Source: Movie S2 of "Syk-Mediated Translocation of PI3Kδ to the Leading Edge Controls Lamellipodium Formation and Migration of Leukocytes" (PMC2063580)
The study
The authors use neutrophil-like differentiated human HL-60 cells (dHL-60), and mouse neutrophils, to test what the tyrosine kinase Syk does downstream of β2 integrins when leukocytes adhere to fibrinogen, polarise and migrate. One tool is a Syk mutant in which tyrosine 323, known as a binding site for the p85 regulatory subunit of class IA PI3-kinase, is replaced by phenylalanine (Y323F).

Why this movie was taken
It shows the mutant condition; a companion movie shows cells expressing non-mutated EGFP-Syk. The dHL-60 cells transiently express EGFP-Syk Y323F, so green should report where the tagged mutant protein is; grey appears to be transmitted light. Cells are in an IBIDI µ-slide coated with fibrinogen, in a gradient of 10 nM of the chemoattractant fMLP; the gradient direction is not marked in the frames. Single panel, one image every 30 s, 17 frames (about 8 min if none were dropped). No clock or scale bar is visible.

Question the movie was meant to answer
How do the shape, protrusions and position of a cell expressing the Syk mutant behave over time in a chemoattractant gradient?

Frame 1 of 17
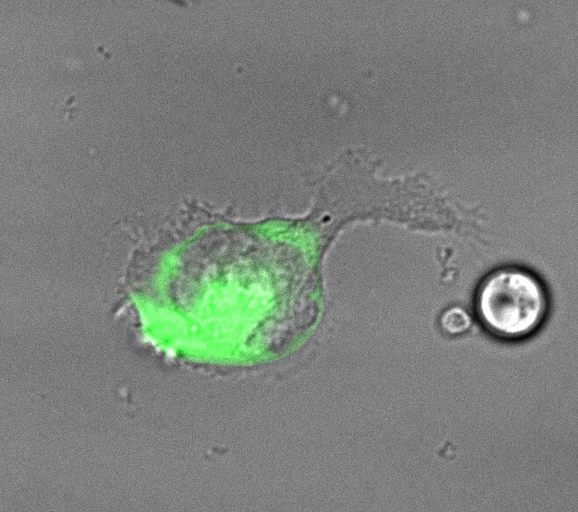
A dHL-60 cell on fibrinogen grips the surface through β2 integrins, chiefly Mac-1, while fMLP acts through its Gi-coupled receptor. In migrating neutrophils, PI3-kinase products, Rac and actin polymerisation normally drive one leading lamellipodium, and RhoA and myosin retract the rear. Engaged β2 integrins activate Syk, and phosphorylated Tyr323 can dock p85. In B cells the same residue is also important for binding Cbl, which helps terminate Syk signalling (PMC5039030), so Y323F may remove more than the p85 site. The movie probes whether the cell can still organise protrusions and move. Endogenous Syk is probably still present.

The cell is already attached and spread, but it has no single clear front. A ragged, thin skirt surrounds part of the body, and a long flat sheet with spiky edges extends from the opposite side through a narrow neck. That sheet could be a protrusion or an unretracted tail; one frame cannot say which. EGFP-Syk Y323F fills the cytoplasm, brightest at one side of the body and reaching toward its centre, and is weak over a large granular region that is probably the nucleus. The thin sheets show no signal, but the display appears to cut off weak fluorescence and saturates in thick cytoplasm, so neither absence from sheets nor brightness in the body settles where Syk is recruited. The round, refractile neighbour appears unspread and has no detectable EGFP.

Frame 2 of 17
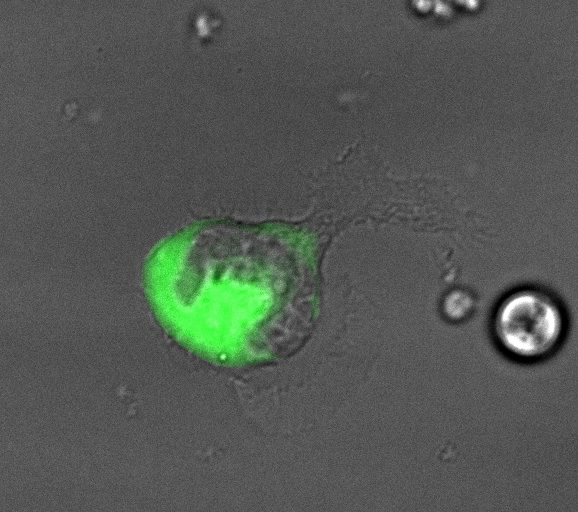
The cell swaps protrusions between sides without moving its body. Over about 30 s it pulls in the ragged skirt and the pointed corner on the EGFP-rich side, which becomes a smooth, rounded edge. Opposite the retracted skirt, a faint, wrinkled thin sheet now spreads well beyond the earlier narrow rim. Actin polymerisation probably drives the new sheet, while myosin contraction or loss of adhesion could explain the retraction. The long sheet beyond the neck keeps nearly the same footprint, so it is still anchored, neither clearly advancing nor retracting. A focus or illumination change makes thin sheets fainter, so some of the skirt's loss may be apparent.

EGFP-Syk Y323F now fills the rounded side, around a darker, finger-like region that is probably a nuclear lobe. Cytoplasm flowing into the rounding, thicker edge would explain this without membrane recruitment, and the new sheet has no obvious signal. One interval cannot show that the mutation causes the competing protrusions.

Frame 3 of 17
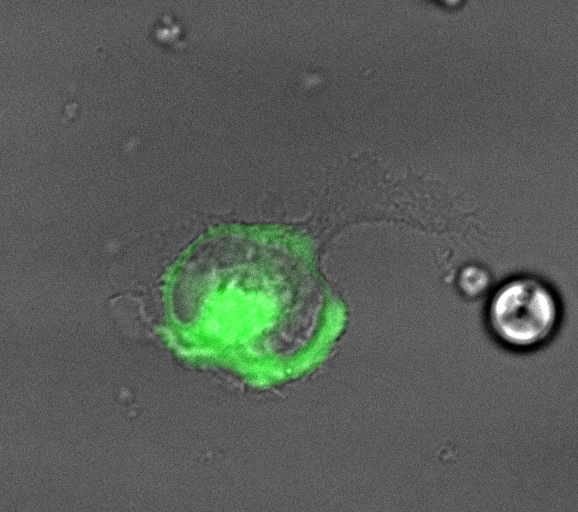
The cell reverses the previous swap: cytoplasm moves around a nearly stationary nucleus, and the thin protrusions change sides again. The thick EGFP-rich crescent on the rounded side drains to a narrow rim, and a faint sheet with a folded edge now extends beyond it. On the opposite side, the wrinkled sheet from the last frame is gone, and a thick EGFP-filled band bulges just outside the nucleus, with short fibres, probably retraction fibres, along the nearby lower margin. Actin polymerisation probably pushes out the new sheet while myosin contraction squeezes cytoplasm toward the collapsing side. A focus change could exaggerate the sheet's appearance.

EGFP-Syk Y323F again follows thick cytoplasm, which cytoplasmic flow explains without recruitment. Its absence from the new sheet is weaker evidence, because a small membrane-bound amount could fall below the display's cut-off. Its persistent central pool sits in the hollow of a curved, probably lobed nucleus. The long sheet stays anchored beyond the neck, so no single front has yet won.

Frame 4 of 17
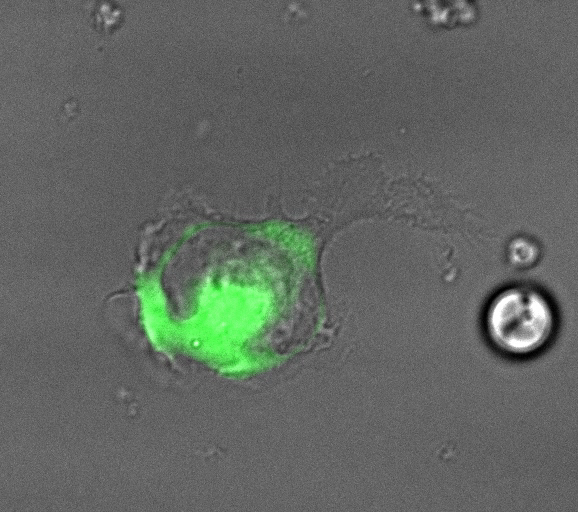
The cell reverses sides again, still without travelling. The thick EGFP-filled band that bulged outside the nucleus drains to a thin rim and its margin pulls in, leaving small ruffles and a faint, flat fringe. On the opposite side, cytoplasm fills a broad band that pushes into ground covered by the thin sheet of the last frame, and a ruffled, EGFP-poor shelf now stands beside it. A small refractile granule, probably the same one, rides with the cytoplasm: it lay in the far band last frame and is now about half a body width away, on the filling side. Bulk flow therefore probably carries the cytoplasm, rather than EGFP-Syk merely rebinding elsewhere. Alternating contraction of the myosin cortex probably drives this flow, while actin polymerisation builds the ruffles. The band has now swapped sides over successive 30 s intervals, though faster switching could be missed between frames.

The nucleus shifts only slightly and shows its curved, lobed outline more clearly around the persistent central EGFP pool. EGFP-Syk Y323F again follows thick cytoplasm, so these frames give no sign of recruitment to the ruffles. The long sheet beyond the neck keeps its footprint; continued anchorage there may help hold the cell in place while short-lived protrusions compete.

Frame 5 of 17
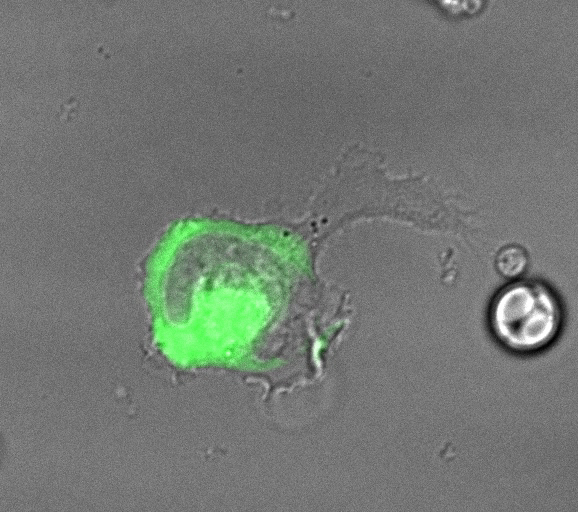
The cell keeps its cytoplasm on the same side this time and starts a new, vigorous protrusion on the opposite flank, so the simple alternation has broken. The EGFP-poor ruffled shelf beside the nucleus has filled with cytoplasm, and the EGFP band now wraps continuously around the curved nucleus. Across the cell, the thin EGFP rim has gone. In its place, an almost EGFP-free area carries tall folds, and a faint, rounded sheet spreads beyond them. Actin polymerisation probably drives this sheet, and folds that fail to adhere probably lift upward as ruffles.

One fold, separate from the thick cytoplasm, now shows EGFP-Syk Y323F, the first clear signal in an isolated ruffle. Cytoplasm stacked in an upright fold could explain it; without a membrane or volume marker, recruitment remains possible.

The long sheet beyond the neck keeps its footprint, including the notch in its margin that was there at the start, and fine fibres still fan from its far end, so it remains anchored and is not visibly retracting. The nucleus barely moves, so the cell extends without translocating.

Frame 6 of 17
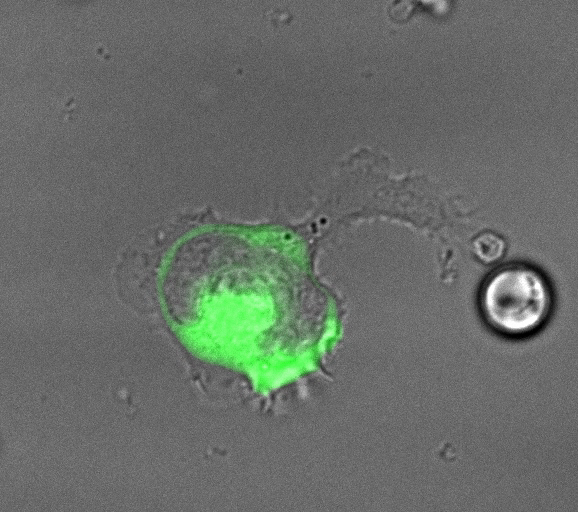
The cell returns to side-switching after the brief break in the last frame. The band outside the nucleus drains to a thin rim, and a faint, EGFP-poor sheet with small ruffles spreads beyond it. On the opposite flank, the rounded sheet and tall folds have gone, replaced by a thick, EGFP-filled margin with short spikes, probably retraction fibres left where adhesions still hold. The new protrusion therefore lasted no more than about a minute. Actin probably drives the sheet, while myosin contraction, with weak adhesion, probably collapses the folds and pushes cytoplasm into that side.

The isolated EGFP-Syk Y323F signal in the fold is now continuous with the bright cytoplasm, which favours filling over recruitment, though it does not exclude recruitment.

A granular, EGFP-poor region now bulges toward the collapsing flank, perhaps a nuclear lobe carried by the flow or a change in its thickness or focus. The long sheet remains anchored, and the body has still barely travelled.

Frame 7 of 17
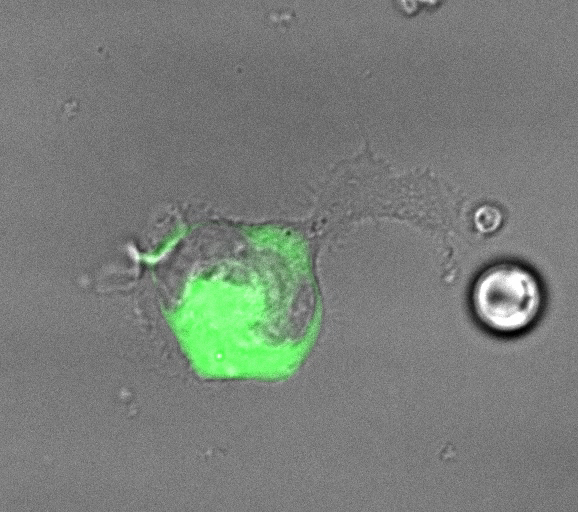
The cell contracts into a compact, angular body while its thin sheet on the opposite flank folds up, so it ends the interval without an effective front. The spiky, EGFP-filled margin smooths out and its pointed corner pulls in. Cytoplasm spreads along that side into a broad mass with a straight edge between two corners, as expected if cortical myosin tension pulls the edge taut between remaining adhesions. The short fibres are gone, probably released or retracted, though a focus shift may hide some.

Across the nucleus, the cytoplasmic rim almost disappears and a tall, refractile fold rises where the faint sheet had spread. Actin probably still pushes there, but poorly anchored membrane lifts instead of gaining ground. EGFP-Syk Y323F lines the ridge, the second ruffle to show it; stacked cytoplasm could again explain this, and recruitment stays untested.

The granular bulge noted last frame now looks like a distinct nuclear lobe. The long sheet stays anchored, and the nucleus has hardly moved.

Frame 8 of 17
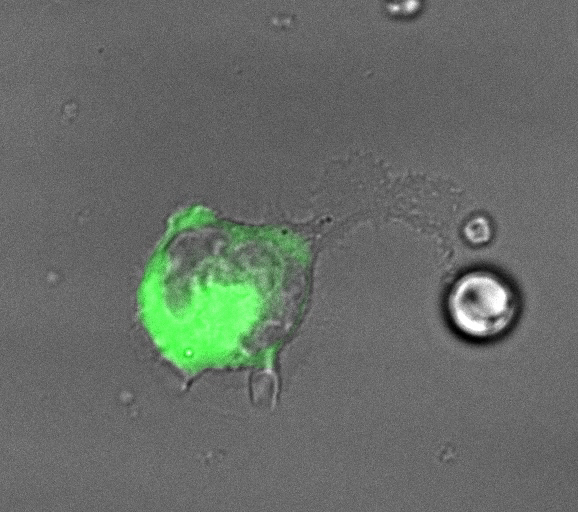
The cell swaps protrusive sides again: the flank that carried the failed fold fills with cytoplasm, and the taut edge seen last frame becomes protrusive. The tall ridge has collapsed, leaving a rounded EGFP-filled knob and a thick crescent around the nearby nuclear lobe. Cytoplasm has drained from the opposite lower corner, where a U-shaped fold now stands at the edge of a very faint sheet; a short spike marks the other corner. Myosin contraction probably drives cytoplasm across the body while actin extends the new sheet, with the fold marking membrane that lifted or buckled.

EGFP-Syk Y323F reaches the root of this fold but is weak in the rest of it, and the earlier ridge signal has merged with thick cytoplasm, so filling again fits better than recruitment. The nucleus shows its separate lobes more clearly but shifts only slightly. The long sheet stays attached, though fainter, perhaps from focus. The round neighbour has slid closer, so it is probably loosely attached.

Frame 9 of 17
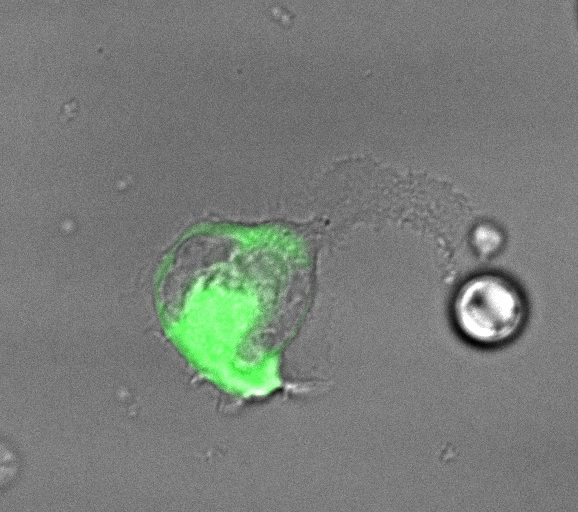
The cell shifts its cytoplasm again, draining the flank that had just filled and pushing into the corner where the U-shaped fold stood. The rounded knob is gone, and the crescent beside the nuclear lobe thins to a rim as that margin pulls in. Cytoplasm now fills a blunt bulge over part of the last frame's faint sheet, ending in a refractile ridge with spikes that are probably folded membrane or retraction fibres. Myosin contraction probably drives the flow, but the ridge suggests the edge is lifting rather than spreading as a stable lamellipodium. Very faint sheets seem to fringe both thin-rimmed flanks.

EGFP-Syk Y323F fills the bulge up to the ridge, where stacked cytoplasm again explains the signal without recruitment. One nuclear lobe now points into the bulge, as if flow bends the nucleus without carrying it far. The long sheet is distinct again in the same place, so its earlier fading was probably focus, and it still anchors the cell.

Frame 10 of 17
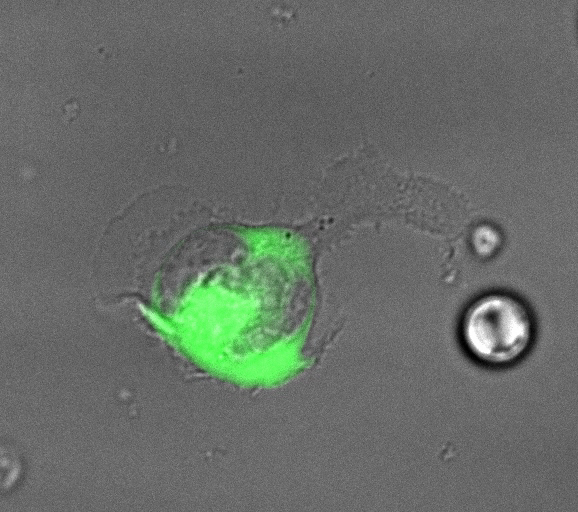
The cell throws out its broadest recent sheet on the thin-rimmed flank while giving up the blunt bulge, so it changes direction again without moving its body. The very faint fringe there has grown within about 30 s into a smooth-edged, wrinkled sheet reaching roughly a third of a body width beyond the nucleus. Actin polymerisation probably drives it, and its flat, arced margin suggests better adhesion than the earlier upright folds. Its lower end, however, is gathered into a sharp fold, so part of it may already be lifting.

At the opposite corner the refractile ridge has collapsed, and cytoplasm spreads into a smooth crescent ending in a point, with short fibres nearby that are probably retraction fibres. The nuclear lobe no longer pokes into that corner, consistent with flow bending it reversibly.

EGFP-Syk Y323F extends from thick cytoplasm into the fold but is undetectable in the flat sheet. Thickness alone would give this pattern; because weak signal appears to be cut off in the display, a thin layer of recruited Syk at the protruding edge cannot be ruled out. The long sheet beyond the neck remains anchored.

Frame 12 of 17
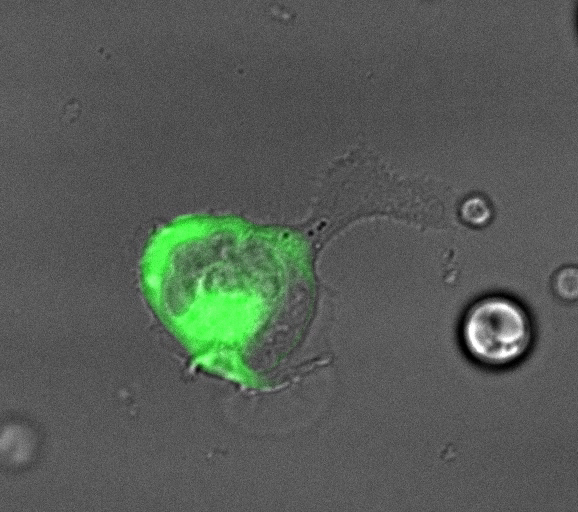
The cell abandons its broadest sheet within about a minute and starts another on the opposite flank, so even a large, flat protrusion fails to become a lasting front. The old sheet first crumples into ruffles and upright folds while cytoplasm begins filling the rim behind it, then disappears as a thick, EGFP-filled crescent rounds up there. My suggestion that this sheet adhered better is weakened: any extra adhesion did not last. The new faint sheet appears before the old one is gone, so the two sides overlap rather than strictly taking turns. It now spreads beyond a long fold, next to a nuclear lobe whose cytoplasmic rim has drained. Actin probably extends it while contraction shifts cytoplasm away.

EGFP-Syk Y323F fills a wedge at the fold's base, fades along the fold and is undetectable in the sheet, again fitting cytoplasmic thickness. The long sheet remains anchored, but its far tip looks shorter and its lower edge smoother, perhaps slight retraction or focus. The nucleus has still barely travelled.

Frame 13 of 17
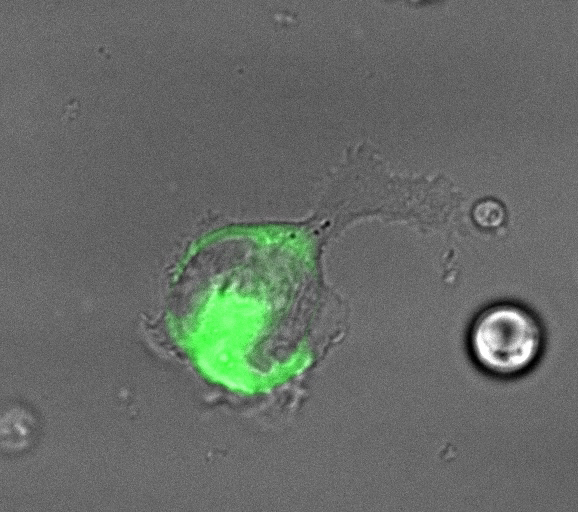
The cell empties the crescent it had just filled and pushes cytoplasm into the flank with the new sheet, but the sheet crumples instead of becoming a front. The rounded, EGFP-filled margin pulls inward and drains to a thin, broken rim, with the nucleus pressed almost against the edge and short fibres outside it that are probably retraction fibres. Myosin contraction there probably drives cytoplasm across the body, where the central pool now merges with a broad crescent wrapping the opposite nuclear lobe. Beyond that crescent, the long fold and smooth sheet have broken into ragged ruffles.

Small, thin folds and sheets now flank the body on both sides as well, so protrusive activity, probably actin-driven, is split among at least three sites. EGFP-Syk Y323F stops at the thick cytoplasmic edge and is undetectable in these ruffles, again fitting thickness rather than recruitment.

The long sheet's far tip and spiky lower edge are visible again, so its apparent shortening last time was probably focus. It remains anchored.

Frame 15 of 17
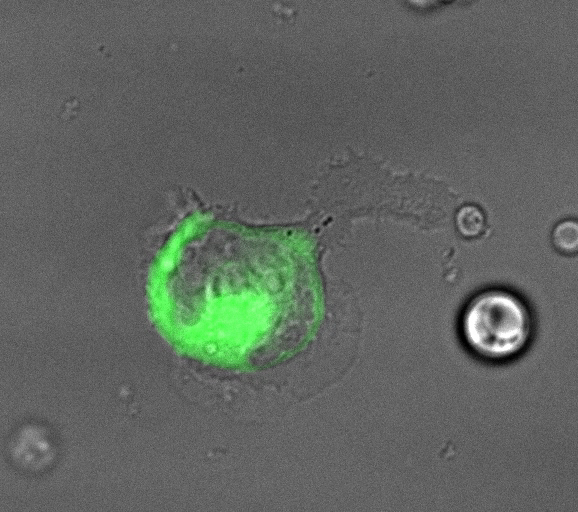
The cell restarts a sheet on the flank that has just lost one, so a failed protrusion does not shut that site down for long. The ruffles there first vanish and the margin pulls into a smooth, taut edge, while cytoplasm bulges beside the nearby nuclear lobe and a faint sheet with spiky folds spreads on the opposite flank. Within the next 30 s the roles reverse: those folds collapse to small ruffles as cytoplasm fills a thick crescent behind them, the bulge drains to a rim, and a broad, smooth-arced sheet spreads beyond it. Actin assembly probably reignites locally as contraction shifts cytoplasm away; why no site becomes dominant remains unresolved.

EGFP-Syk Y323F enters the roots of the folds before their flank fills, but is undetectable in the new sheet, again favouring cytoplasmic filling over recruitment. The long sheet remains anchored, and the nucleus bends and shifts slightly without sustained travel.

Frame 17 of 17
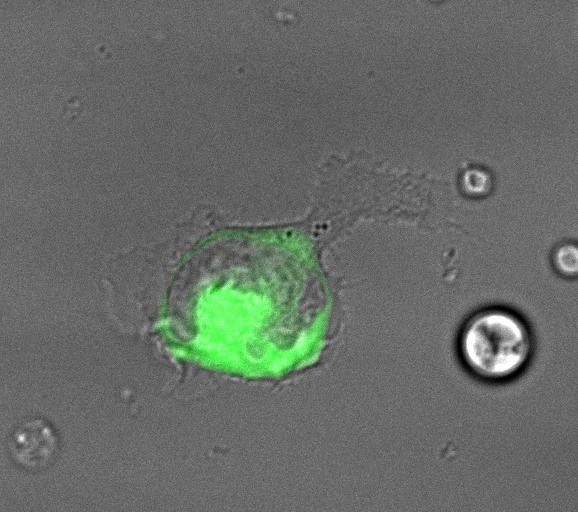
The cell ends the movie as it has behaved throughout, swapping protrusions without choosing a front. The smooth-arced sheet first crumples into upright folds as cytoplasm enters the rim behind it. Its flank then fills into a thick, angular band, while the opposite crescent drains to a thin rim and a broad, faint sheet spreads beyond it. Actin assembly and myosin-driven flow probably still alternate this way. EGFP-Syk Y323F again marks thick cytoplasm and some fold roots, but not the flat sheet.

The long sheet's far end now looks shorter, with a thin strand reaching past it, probably partial retraction, though focus could contribute. Its neck remains attached.

Over about 8 min the nucleus deforms but shifts by less than a tenth of a body width. Protrusion and contraction clearly work; what is missing is a lasting front. In the companion movie, a cell expressing non-mutated EGFP-Syk stays elongated with one protrusive end and advances by roughly three quarters of its length in the first 4 min. The contrast fits a role for Tyr323–p85 docking in stabilising polarity. Loss of Cbl binding to the same residue, the attached tail or cell-to-cell variation could also contribute, and one cell per condition, probably retaining endogenous Syk, cannot separate them.

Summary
This dHL-60 cell grips fibrinogen, probably through β2 integrins, and repeatedly builds and withdraws protrusions without travelling. At 0 min it is already spread, with a ragged skirt on one side and a long, anchored sheet beyond a narrow neck. From 0.5 to 3 min, cytoplasm marked by EGFP-Syk Y323F mostly swaps sides around the nucleus, and thin sheets often spread where the cytoplasmic rim drains. Over the whole movie the two flanks fill in opposition, with a rough cycle of 1.5–2 min. Actin assembly probably extends these sheets, while myosin contraction probably moves the cytoplasm. From 3 to 4 min, protrusions fold upright and collapse. A broad sheet at 4.5 min is gone by 5.5 min, when another has spread on the opposite flank. That one has broken into ruffles by 6 min, and a sheet regrows on the same flank by 7 min. At 8 min the sides have swapped again. The nucleus bends but shifts by less than a tenth of a body width, and the long sheet's far end looks shorter, but its neck still holds. The tagged mutant mostly follows thick cytoplasm and is undetectable in flat sheets, where the display would hide weak signal.

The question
The cell keeps changing shape, extends short-lived protrusions from several sides, and makes almost no net movement in about 8 min. The movie answers this descriptive question clearly for one cell. Frames 2–4 show early side-switching, frames 10–12 the loss of a broad sheet, frames 13–15 competing sites and regrowth, and comparing frames 1 and 17 shows the lack of travel.

It answers only partly what the mutation does. In the companion movie, a cell with non-mutated EGFP-Syk stays elongated, keeps one protrusive end and advances about three quarters of its length in the first 4 min. Here protrusion and contraction persist without a lasting front, consistent with Tyr323 supporting stable polarity. In other HL-60 work, switching on PI3-kinase uniformly is enough to polarise cells, although neutrophils can also polarise without its activity (PMC2518103). However, this is one cell per condition, endogenous Syk probably remains, PI3-kinase activity is not reported, and Tyr323 is also important for Cbl binding in B cells (PMC5039030). The unmarked gradient prevents judging directional sensing.

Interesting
Sheets often spread where cytoplasm drains, then crumple as it returns. A refractile granule, probably the same one, crosses about half the body between frames 3 and 4 in step with the EGFP, which supports bulk flow. Local contraction and actin assembly may be coupled across the cell; alternatively, local negative feedback on Rac, demonstrated at HL-60 fronts (PMC10553818), may end each sheet. The opposition between flanks is fairly secure, the period rests on only about five cycles, and the cause is unknown. Faster imaging of F-actin and myosin, with local optogenetic RhoA activation, could test which comes first.

The neck and long sheet stay attached throughout, and dark granules linger around the neck, already several by frames 5–6. Their apparent number changes with focus, so there is no sign that they accumulate. The sheet may be an unreleased tail that restrains the body: anchorage is clear, restraint is a guess. Cutting the neck by laser and labelling integrins would test this.

A bright EGFP-Syk Y323F pool persists in the nuclear hollow while peripheral cytoplasm moves. It may be simply thick cytoplasm or an organelle-rich centre around the centrosome. Persistence is clear; enrichment cannot be judged because the display is saturated there. Unsaturated imaging with a co-expressed volume marker, a centrosome label and optical sectioning could distinguish these.

